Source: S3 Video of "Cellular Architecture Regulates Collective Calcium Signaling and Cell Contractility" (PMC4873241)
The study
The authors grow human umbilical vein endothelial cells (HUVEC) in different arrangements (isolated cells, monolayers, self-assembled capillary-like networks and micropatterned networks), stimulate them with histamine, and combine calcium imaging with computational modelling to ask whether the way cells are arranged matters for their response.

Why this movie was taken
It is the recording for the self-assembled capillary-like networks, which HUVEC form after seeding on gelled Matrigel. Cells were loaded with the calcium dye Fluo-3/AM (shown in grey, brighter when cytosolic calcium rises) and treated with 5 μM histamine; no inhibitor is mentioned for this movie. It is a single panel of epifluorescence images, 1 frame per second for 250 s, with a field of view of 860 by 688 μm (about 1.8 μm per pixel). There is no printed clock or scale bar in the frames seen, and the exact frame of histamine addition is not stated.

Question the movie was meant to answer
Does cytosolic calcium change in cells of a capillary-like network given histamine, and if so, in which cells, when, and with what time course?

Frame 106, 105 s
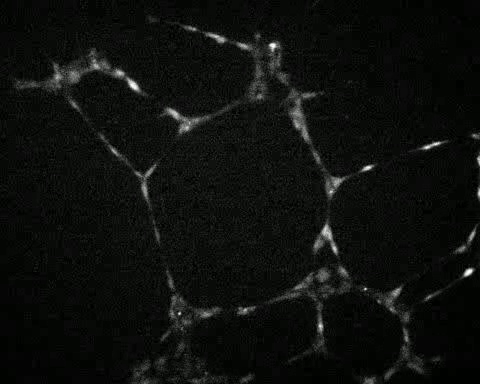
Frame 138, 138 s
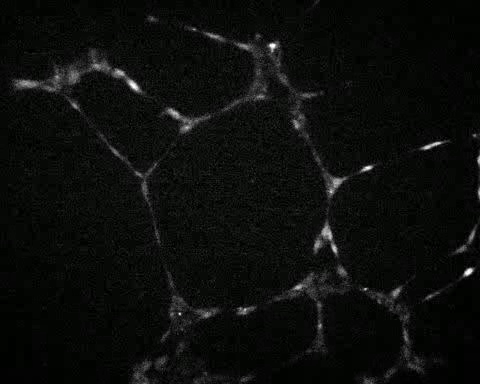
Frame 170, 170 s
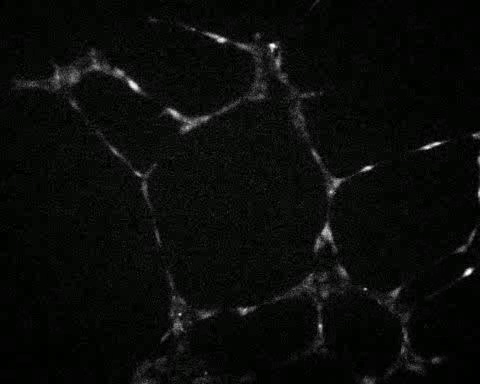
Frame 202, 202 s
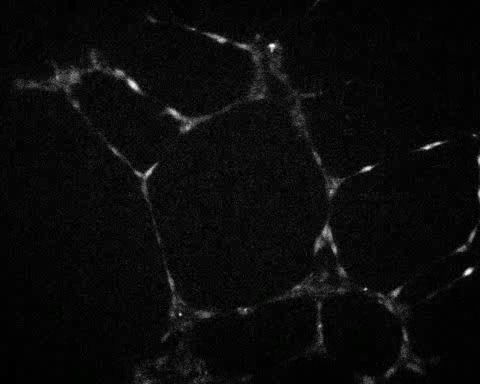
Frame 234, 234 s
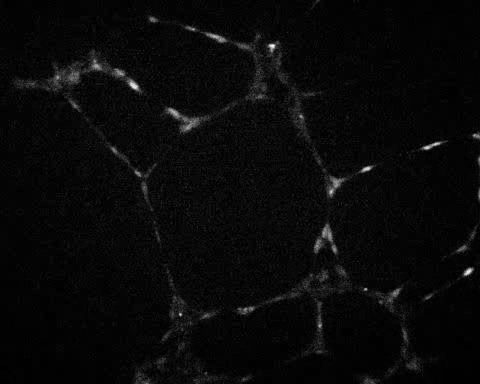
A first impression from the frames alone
Possible slow calcium hand-on from the spur up the right-hand strand. Seen in frames: the spur is bright at about 143-150 s, the strand just above its foot stands out by 157 s, a longer stretch is bright at 164 s, and the strand's upper part is brightest at 164-171 s. The gel stays dark. By eye this path is some 60-90 µm, giving a few µm/s, clearly slower than the 17 µm/s cited in the notes for HUVEC chains. The notes scored the strand's peak near 167 s but not the earlier spur event. Established: IP3, calcium or released ATP can pass between endothelial neighbours. Inference: this is a short, slow relay along the cord. The summary's averaged correlation between sites would miss it if that correlation allowed no time lag, because delays here are about 6-15 s. Unrelated transients lining up by chance remain a serious alternative.

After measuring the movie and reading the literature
Neighbouring cells flash in turn, probably no relay
In one network of blood-vessel cells given histamine, neighbouring cells flash with calcium a few seconds apart, but the cell nearest the supposed sender fires last and the timed order occurred once and never repeated, so a signal handed from cell to cell along the strand is not supported.

Cells in this network keep pulsing with calcium after the first histamine response. The reader saw a side spur, then the strand above its foot, then the strand's upper part brighten at about 143-171 s, and asked whether a signal was handed along the cord.

Three things could not be tested: a second network, blockers on this sequence, and which cells touch. So what follows is about timing in one movie, not cause.

The brightening is real. Events rise six to ten times above frame noise, with drift and repeated frames excluded. Half-rise frames are 146 for the spur, 157 for the first strand site and 165 for the upper one.

A contiguous relay fits badly. The kymograph has separate cell-sized blocks with no front. The foot, which lies between spur and strand, fires last, at frame 172, and follows the spur within 3-15 s in 0 of 2 spur events. The order does not repeat: the first strand site follows the spur in 1 of 2 spur events, and the upper site follows the first in 1 of 4. That first site pulses at 157, 186 and 217, near every 30 s, so its 157 event fits its own beat, though that rests on three clear pulses.

Some measurements go the other way. For these sites, random time shifts give the order in only 6% of trials, although the sites were picked for looking ordered. The foot fired 21-23 s after the spur in 2 of 2 cases (chance 5.5%, window chosen afterwards). I first thought the rise inside cells ran toward the spur; bootstrapping does not support any direction, and I withdraw it. Across the movie, 59 ordered three-site sequences were found against 43 +/- 8 expected: most such sequences arise by chance, perhaps not all.

The paper already describes irregular pulses without apparent synchronisation between neighbours and plots staggered pulses in Figs 1G and 5A. Zebrafish sprouts agree. Poked HUVEC chains carry fast ordered waves.

One wider idea stays open. Sites 20-60 um apart have 91 onset pairs at 6-15 s lag against 66 +/- 7 expected, with no significant excess farther away; block removal does not abolish it, but a site-identity shuffle weakens it. The monolayer shows none, with few events. Gap-junction coupling is a possible cause, inferred only.

Verdict: sequence confirmed; relay not supported; chance ordering of unsynchronised oscillations about 80% likely.

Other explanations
A. Contiguous relay spur-foot-c1-c2 by IP3, calcium or ATP (about 4%). For: onset delays of 8-10 s; gap junctions matter for these oscillations (18beta-GA). Against: foot fires last; 0 of 2 spur events followed by foot within 3-15 s.
B. Relay that skips the foot, by hidden contact or released ATP, or partial links such as c1 to c2 or a slow spur-to-foot influence at 21-23 s (about 15%). For: 6.0% and 5.5% chance figures above. Against: 1 of 2 and 1 of 4 repeats; c1 event fits its own 30 s beat; few events, windows post hoc.
C. Loose delayed neighbour coupling over the whole network, compatible with chance ordering at this spot (see novel case).
D. Drift, focus or compression artefact (about 1%). Against: checks; staggered cell-shaped signals.

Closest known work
Nearest: PMC4873241 (source, opened), same movie, calls neighbours unsynchronised; the ordinary reading here is theirs. Left as new: only an unreplicated lag statistic.
PMC3531288 (passages opened): HUVEC chains poked mechanically; 1.8 s per cell, 31 um spacing, about 17 um/s. Same cells and linear contact; differs in being a triggered ordered wave.
PMC4720519 (passages opened): zebrafish sprouts; 78.9% of stalk and 91.6% of tip oscillations independent, with a 10 s criterion. Same conclusion; differs in vivo, VEGF-driven.
PMC9170162 (passages opened): intact artery, acetylcholine or histamine; signals propagate to neighbours, cross-correlation with 2.5 s lag and scrambled controls. So lagged neighbour coupling is a known kind; differs in tissue and lag.
PMC9328419 (abstract only): 18beta-GA also inhibits IP3-mediated calcium signalling.

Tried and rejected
Travelling front in the kymograph: none. Drift, repeated frames, keyframe timing: rejected. Within-cell direction of rise: I first took it as opposite to the relay; slopes have 95% intervals including zero in 6 of 6 events, withdrawn. Local chance of the named order: 6.0%, so not trivially common for these sites. Network lag excess: attacked with thresholds, smoothing, late events, identity shuffle, jitter, far pairs, halves, monolayer, matched selection, block removal; holds against time-shift nulls, weakens against identity shuffle. Positive control: one injected relay per ten events gave z 0.8-3; 5% not detected, so rare relays would be missed. Monolayer, lag 6-15 s: 15 observed, 15 +/- 3 expected, low power. Final literature search found nothing closer.

